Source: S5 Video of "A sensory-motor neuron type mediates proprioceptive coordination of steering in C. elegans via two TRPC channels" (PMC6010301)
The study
The authors study how C. elegans steers its head during forward crawling. They examine mutants of two TRPC channel genes, trp-1 and trp-2, and the SMD head neurons (dorsal pair SMDD, ventral pair SMDV), using behaviour tracking, calcium imaging, cell ablation and optogenetics.

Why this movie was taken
It belongs to the optogenetic experiments. A transgenic young adult hermaphrodite carries lad-2p-Δ1::ReaChR::mKate2, a light-activated channel expressed in SMDD and SMDV and also in ALN, PLN, SAA and SDQ. It crawls freely on an NGM agar plate, seen as a dark worm on a yellow background; no fluorescence reporter is being read out. According to the methods, recordings have 10 s without green light, 10 s of 565 nm green light, then 10 s without. The caption does not say whether this animal was fed all-trans-retinal, the cofactor the channel needs, but it is presumably a retinal-fed animal. Caption orientation: dorsal up, ventral down, moving forward toward the right. No clock or scale bar is visible in the first and last frames.

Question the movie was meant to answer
Does activating the SMD neurons together with light change how the worm moves, and if so, how, when and for how long?

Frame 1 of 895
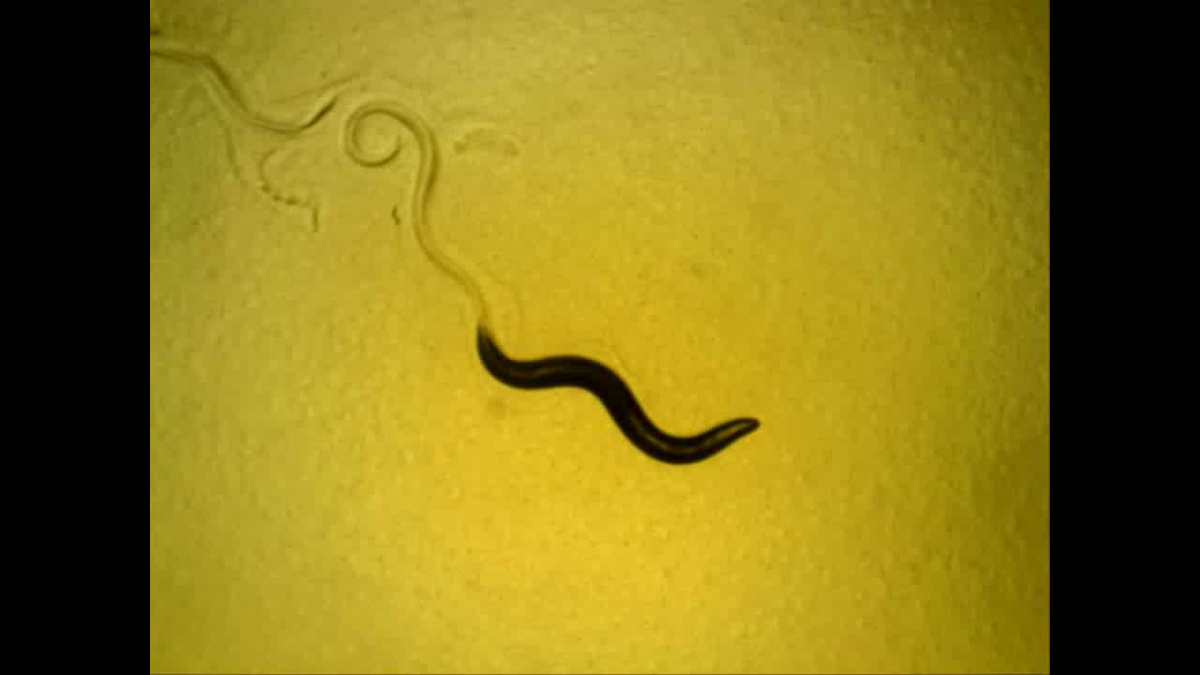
The animal is a young adult lying on its side, so the dorsoventral bends that drive crawling lie flat on the agar. Dorsal and ventral body-wall muscles contract in alternation, and each bend travels from head to tail, pushing the worm forward. At the front, cholinergic SMDD and SMDV motor neurons act on dorsal and ventral head and neck muscles respectively. In other work their activity alternates with head bending, and their long processes running back along the body make them candidates for sensing bend as well as driving it. Green light should open ReaChR in both pairs at once, overriding that alternation, but ALN, PLN, SAA and SDQ carry the channel too, so any effect cannot be assigned to SMD alone.

By the protocol this should be the period before light. The worm holds a normal crawling posture: smooth, shallow bends of opposite sign along the trunk, with the tapered head curving gently dorsally. A groove in the agar joins its tail, consistent with forward travel along a single sinuous path. Farther back the groove curls into a tight loop, so this animal probably made a deep turn earlier, and one such bend later would not by itself prove a light effect.

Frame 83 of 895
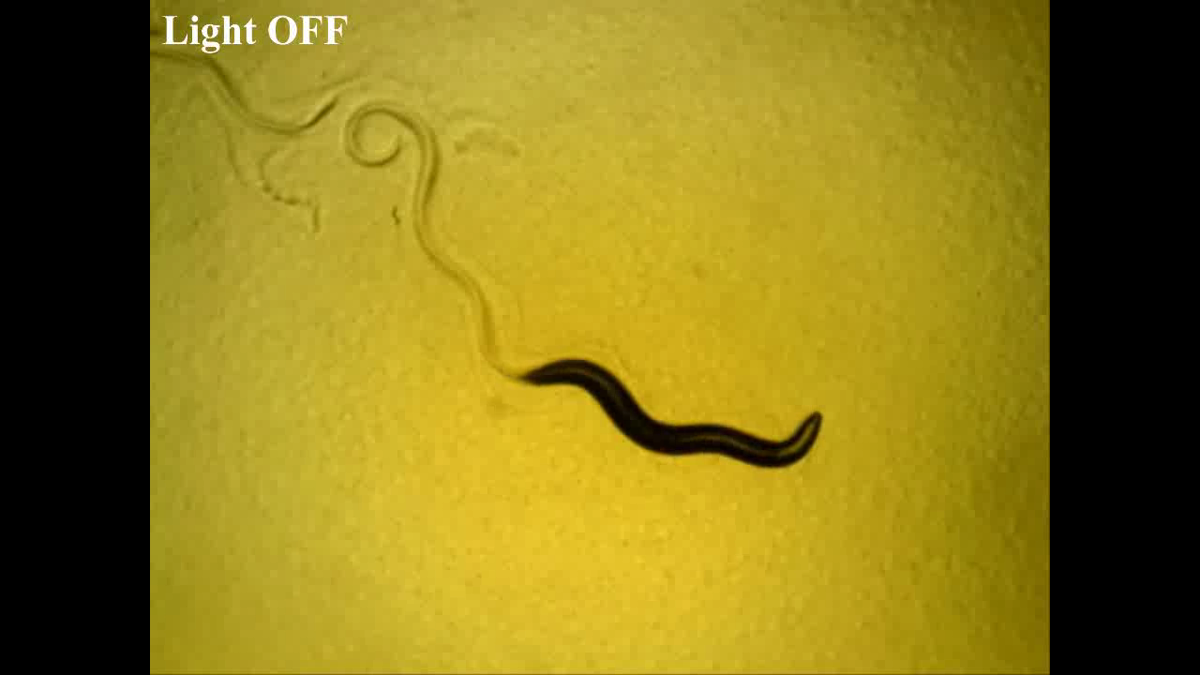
With the light off, as the on-screen label now confirms, the head motor circuit completes one ventral-to-dorsal swing on its own. The head leaves its gentle dorsal curve, hooks ventrally by frame 28, straightens, then bends dorsally again, more sharply than at the start. Each bend turns the head through some 80 to 90 degrees. This is the alternation expected if ventral and dorsal head muscles take turns contracting, probably with SMDV and SMDD, among other head motor neurons, active in opposite phases.

The trunk does not keep pace. It slides forward along its own groove at first, comes almost to rest between about frames 31 and 57, and moves again as the head crosses to the dorsal side near frame 60. The ventral head bend therefore relaxes while the body wave is nearly paused, but the new dorsal bend forms as propulsion resumes, so head bending is only partly separable from crawling. The ventral bend just behind the head also flattens during this swing instead of passing back at full depth. Uneven speed and deep head bends thus belong to this animal's unstimulated baseline.

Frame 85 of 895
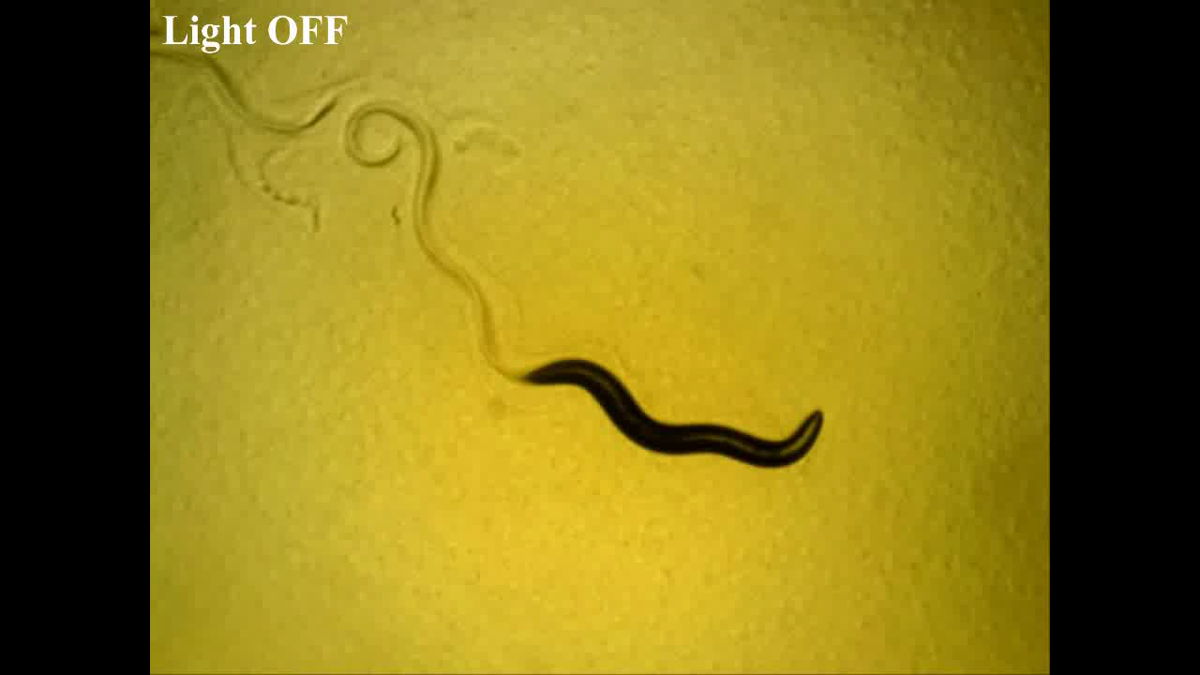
The motor system did not visibly change: the head muscles still hold the sharp dorsal bend, the trunk keeps the same set of bends, and the light is still off. Any forward slip of the body is too small to read as a change in speed. If the 895 frames span the 30 s protocol, this step lasts under a tenth of a second, a small fraction of the head swing that took most of the preceding frames.

This stillness says only that the head muscles did not switch sides in that time. It cannot show whether the dorsal bend is being actively held, perhaps with SMDD input, or is simply near the turning point of its swing, where a bend naturally changes slowest. The posture remains part of the unstimulated baseline, so a dorsally bent head alone would not count as a ReaChR effect later.

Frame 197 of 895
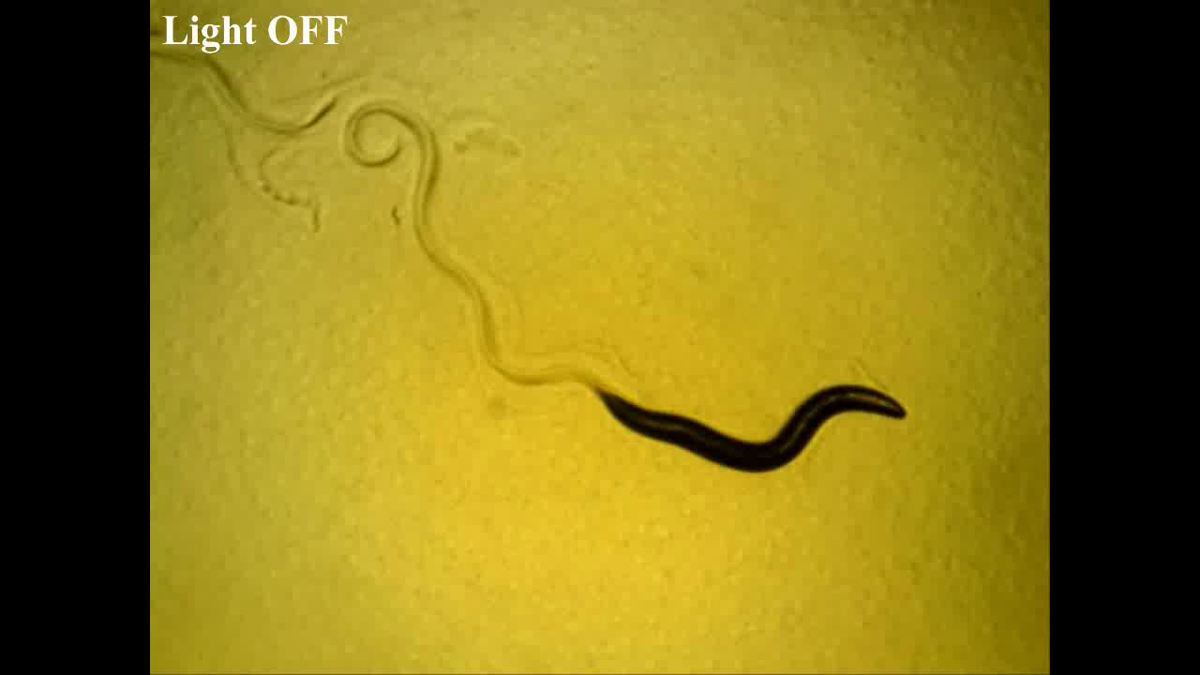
With the light still off, the motor system passes the dorsal bend from head to midbody while the head switches to a ventral bend. The dorsal bend stays almost fixed on the agar and deepens as the body slides through it, so the contraction wave runs backward along the animal at about its forward speed, with little slip. The bends nearest the tail move off its end into the groove.

The head stays dorsal well past frame 85, to at least frame 122, so that posture was not just a brief turning point. The switch is then uneven: the nose tips slightly ventrally by about frame 133, flicks back into a sharp dorsal hook near frame 153, and is clearly ventral from frame 169 onward. Forward progress almost stops around this flick, from about frame 141 to 165, and picks up again as the ventral bend forms. Small head casts thus ride on a slower swing and can accompany a second pause in crawling, probably as SMDD and SMDV and other head motor neurons alternate in driving head muscle. Natural reversals are therefore irregular, and one hesitation under light would be weak evidence.

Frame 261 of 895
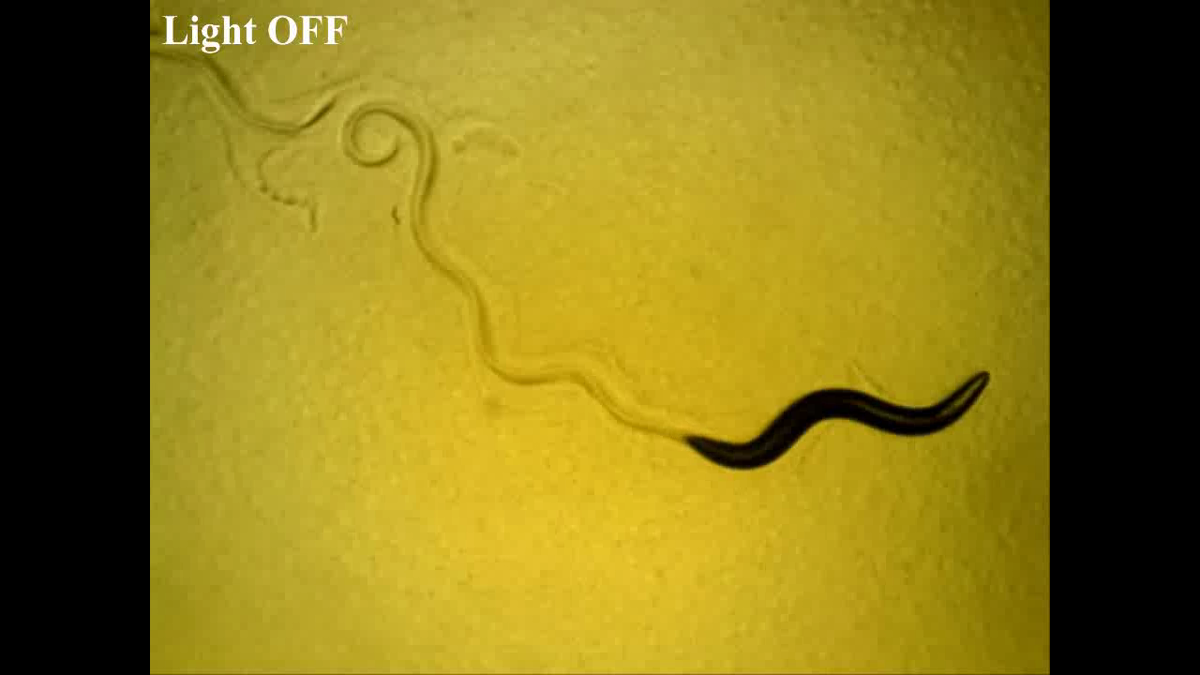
With the light still off, the head circuit completes another ventral-to-dorsal switch, this time smoothly and together with forward travel. The ventral bend peaks near frame 208, then the nose tip turns dorsally by frame 218 and the neck follows, forming a clear dorsal bend by frame 240 that deepens to frame 261. Dorsal head muscle probably takes over from the tip backward as SMDD and other dorsal head motor neurons replace their ventral counterparts.

Meanwhile the older dorsal bend shifts from midbody to near the tail and the ventral bend from neck to midbody, both staying nearly fixed on the agar. In other work, B-type motor neurons pass bends backward by sensing curvature just ahead of them, and this steady hand-over fits that. The trunk advances fastest around frames 218 to 240, so swing and propulsion are better coupled here than during the early stall. A dorsal bend seen at light onset could simply be this swing continuing.

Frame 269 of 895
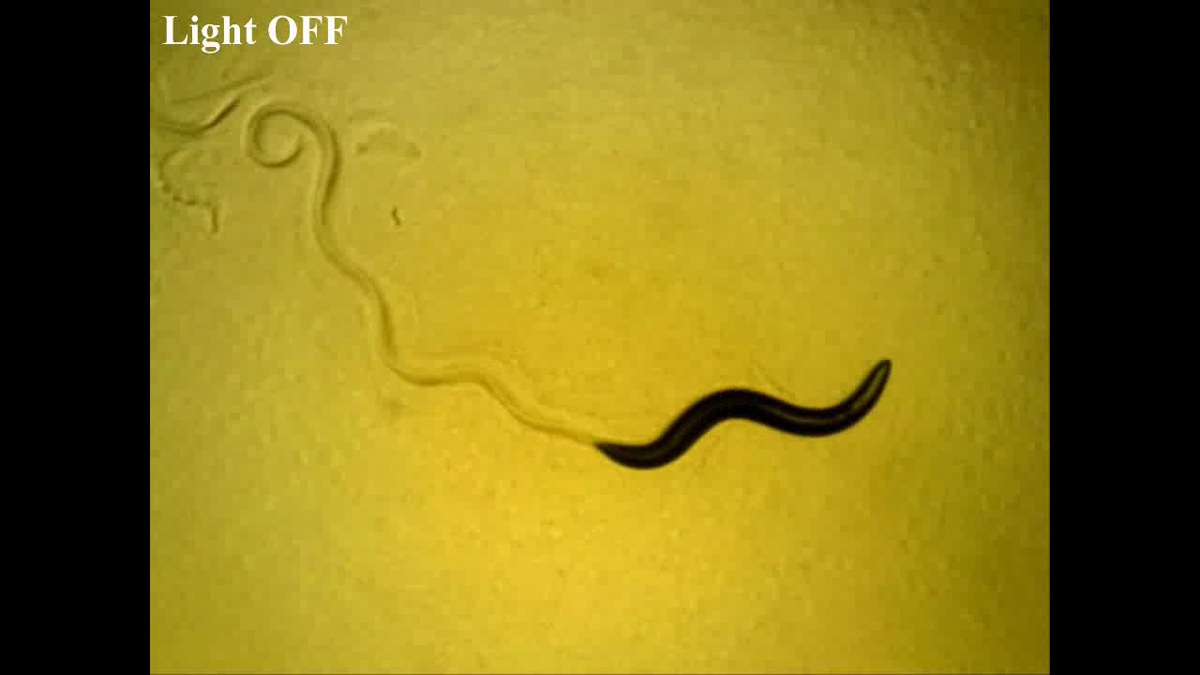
With the light still off, the head circuit brings its dorsal swing close to its turning point. The head and neck curl only a little further between frames 261 and 269, so the nose points slightly more steeply dorsally. Dorsal head and neck muscles are therefore probably near peak shortening, perhaps with SMDD among the motor neurons driving them.

The trunk keeps crawling at about its usual unstimulated pace, advancing roughly 3% of body length as its bends stay nearly fixed on the agar and the tail slips along its groove. The worm's apparent backward jump is the plate being recentred, since the tracks shift with it, and is not a reversal. This interval lasts about a quarter of a second if the movie spans 30 s, too short to judge a change in crawling speed. Further dorsal bending would be a continuation of this spontaneous swing, so only a change in its depth or duration could later be read as an effect of light.

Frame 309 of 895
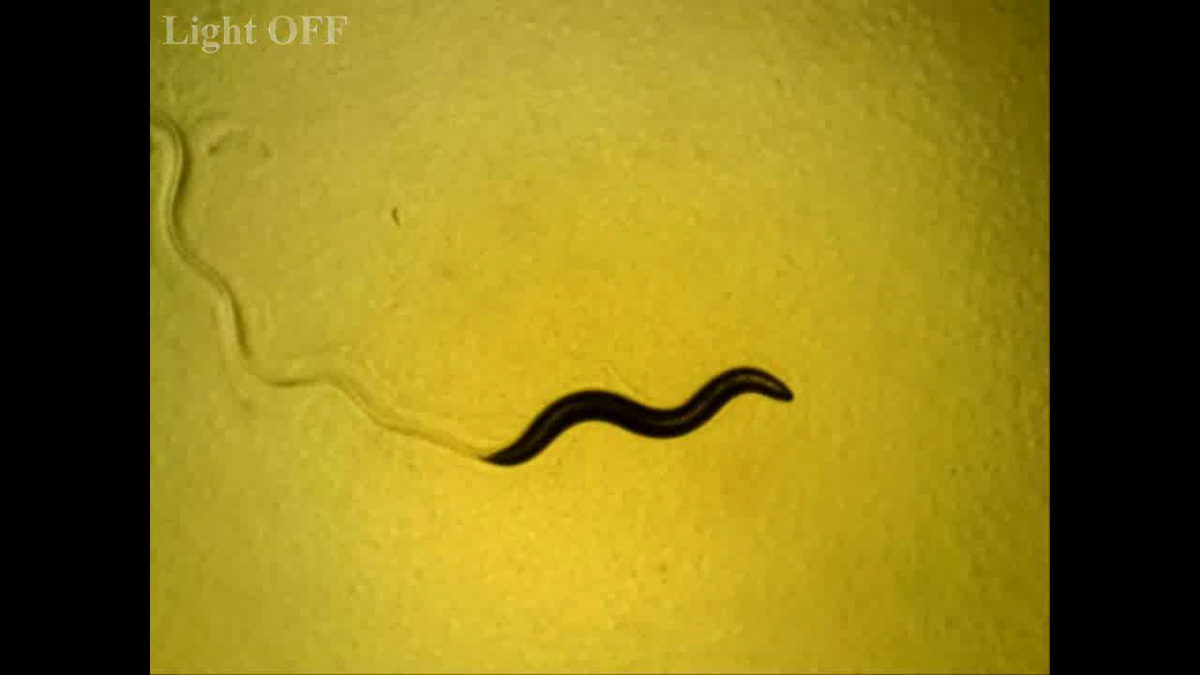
The head circuit ends the dorsal swing and drives a ventral one. The dorsal curl relaxes by frame 276, the nose tips ventrally by 282, and a ventral head bend deepens smoothly through 309, spreading from the tip into the neck. Ventral head muscle is probably taking over, with SMDV among the motor neurons recruited as SMDD quiets. The dorsal bend the head made is left behind the neck, while the older bends stay nearly fixed on the agar as the worm slips slowly forward.

The "Light OFF" label is fading, so illumination is probably about to begin, but this switch started well before that and is spontaneous. The head is now ventral and still deepening, at a depth within its earlier range. Further ventral bending just after onset could therefore be carry-over; a bend held unusually long or deep, or a halt in forward waves, would be stronger evidence of ReaChR action.

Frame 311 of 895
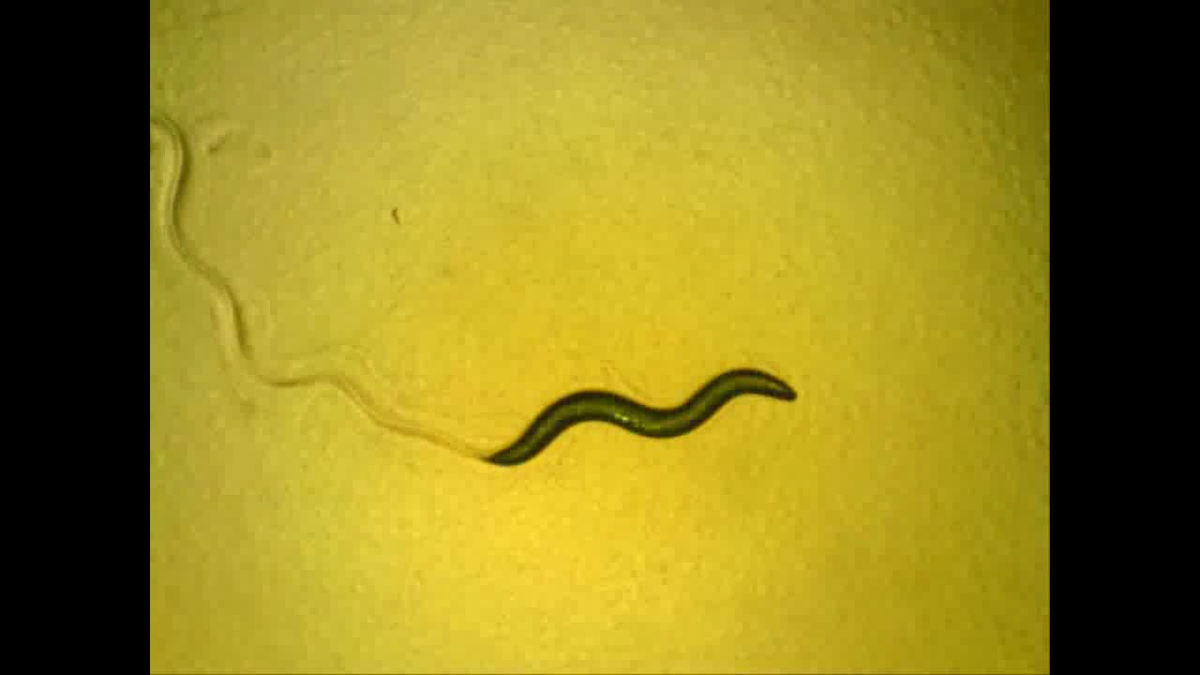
The stimulus has probably just reached the SMD neurons: the "Light OFF" label is gone and the whole body brightens abruptly between frames 309 and 311. This brightening is most likely stimulation light scattered by the animal, not a report of ReaChR expression or neural activity. If retinal is present, the channel should now be letting cations into SMDD and SMDV together, and into ALN, PLN, SAA and SDQ, depolarizing them.

The muscles show no visible response yet. The head keeps the ventral bend it formed before onset, the trunk bends hold their shape, and the nose slips forward only slightly. If the movie spans 30 s, two frames is about 70 ms. ReaChR opens within milliseconds to tens of milliseconds in other work, but transmission and muscle shortening must follow, so the lack of movement does not argue against activation. It does fix the starting state: forward crawling, head ventral.

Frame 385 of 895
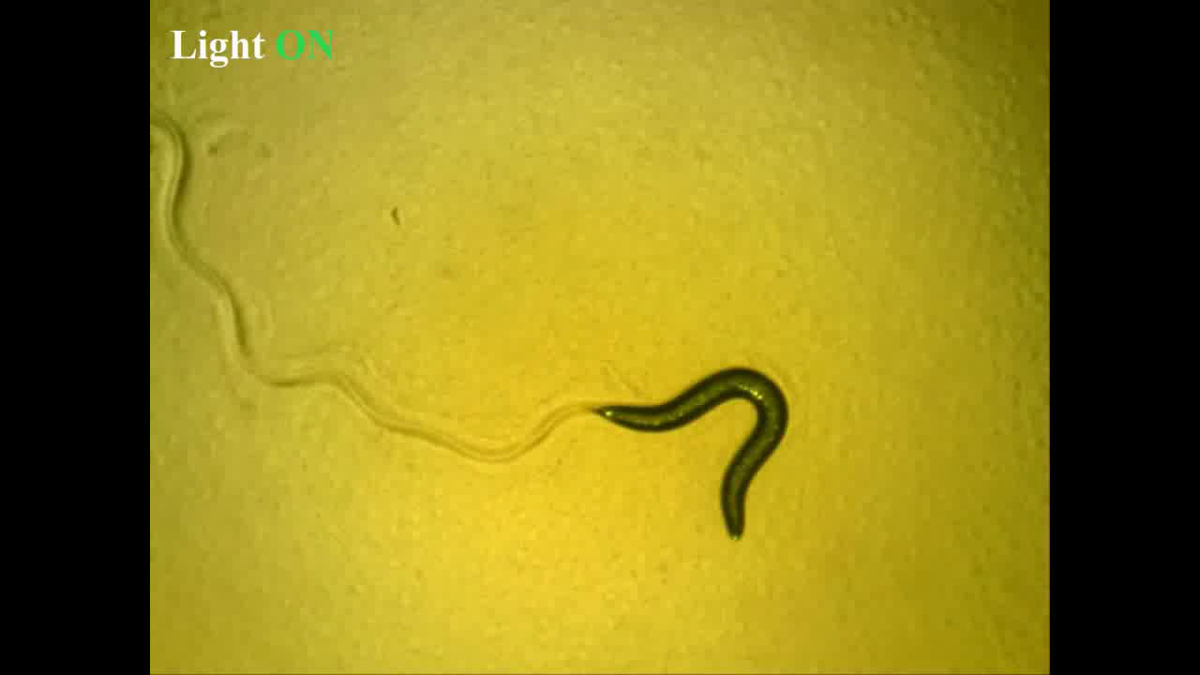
The SMD neurons and the other ReaChR-expressing cells are now under light, as the label confirms, and the ventral swing already under way becomes a much deeper ventral turn. The nose curls more sharply by about frame 319, roughly 0.3 s after onset if the movie spans 30 s, and by 348 the head has curled back toward the trunk through about 190 degrees, twice the deepest bend in the watched baseline. Balanced drive to both sides should stiffen or straighten the head, so ventral output probably wins, through stronger SMDV drive or by amplifying the side already active. In other work joint SMD photostimulation also made worms reorient more often, and retinal-free controls did not respond (PMC8626090). Carry-over and a chance deep turn, like the earlier loop in the track, remain possible.

The head does not lock: it unbends from about frame 360, and a moderate dorsal bend forms by 385 with the light still on, so alternation is not abolished. The deep bend passes back into the trunk, staying nearly fixed on the agar, while the whole animal accelerates, from about 7% of body length per second just before light to about 12% and then 18%. Forward propulsion is thus enhanced, beyond most of the baseline though close to its fastest burst, along a path redirected by roughly a right angle ventrally.

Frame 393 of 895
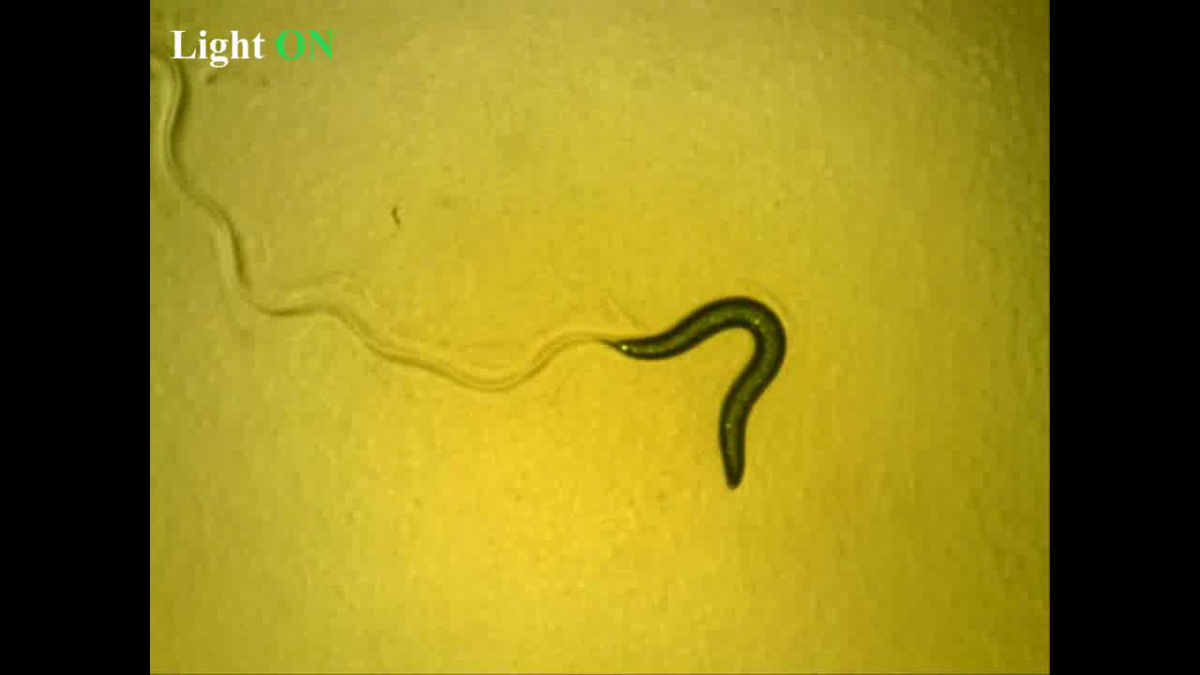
The worm keeps crawling forward out of its deep ventral turn, and the dorsal bend that replaced it at the head stays shallow. The nose pushes onto fresh agar while the tail draws forward along its groove, and the deep ventral bend stays fixed on the agar as the trunk slides through it at about 17% of body length per second. The body-wall wave therefore still runs tailward under light; the apparent lift of the animal is the plate being recentred, not a reversal.

The dorsal swing of the head has already ended: the nose straightens and drifts slightly ventrally, while the gentle dorsal bend moves back into the neck. Dorsal muscle contraction is probably fading at the tip as it passes to the neck, perhaps because continued drive to SMDD and SMDV together opposes a large swing to either side. The interval, about a quarter of a second if the movie spans 30 s, is too short to separate that from a spontaneous shallow swing. It does show that nearly 3 s of illumination neither locks the head ventrally nor stops propulsion.

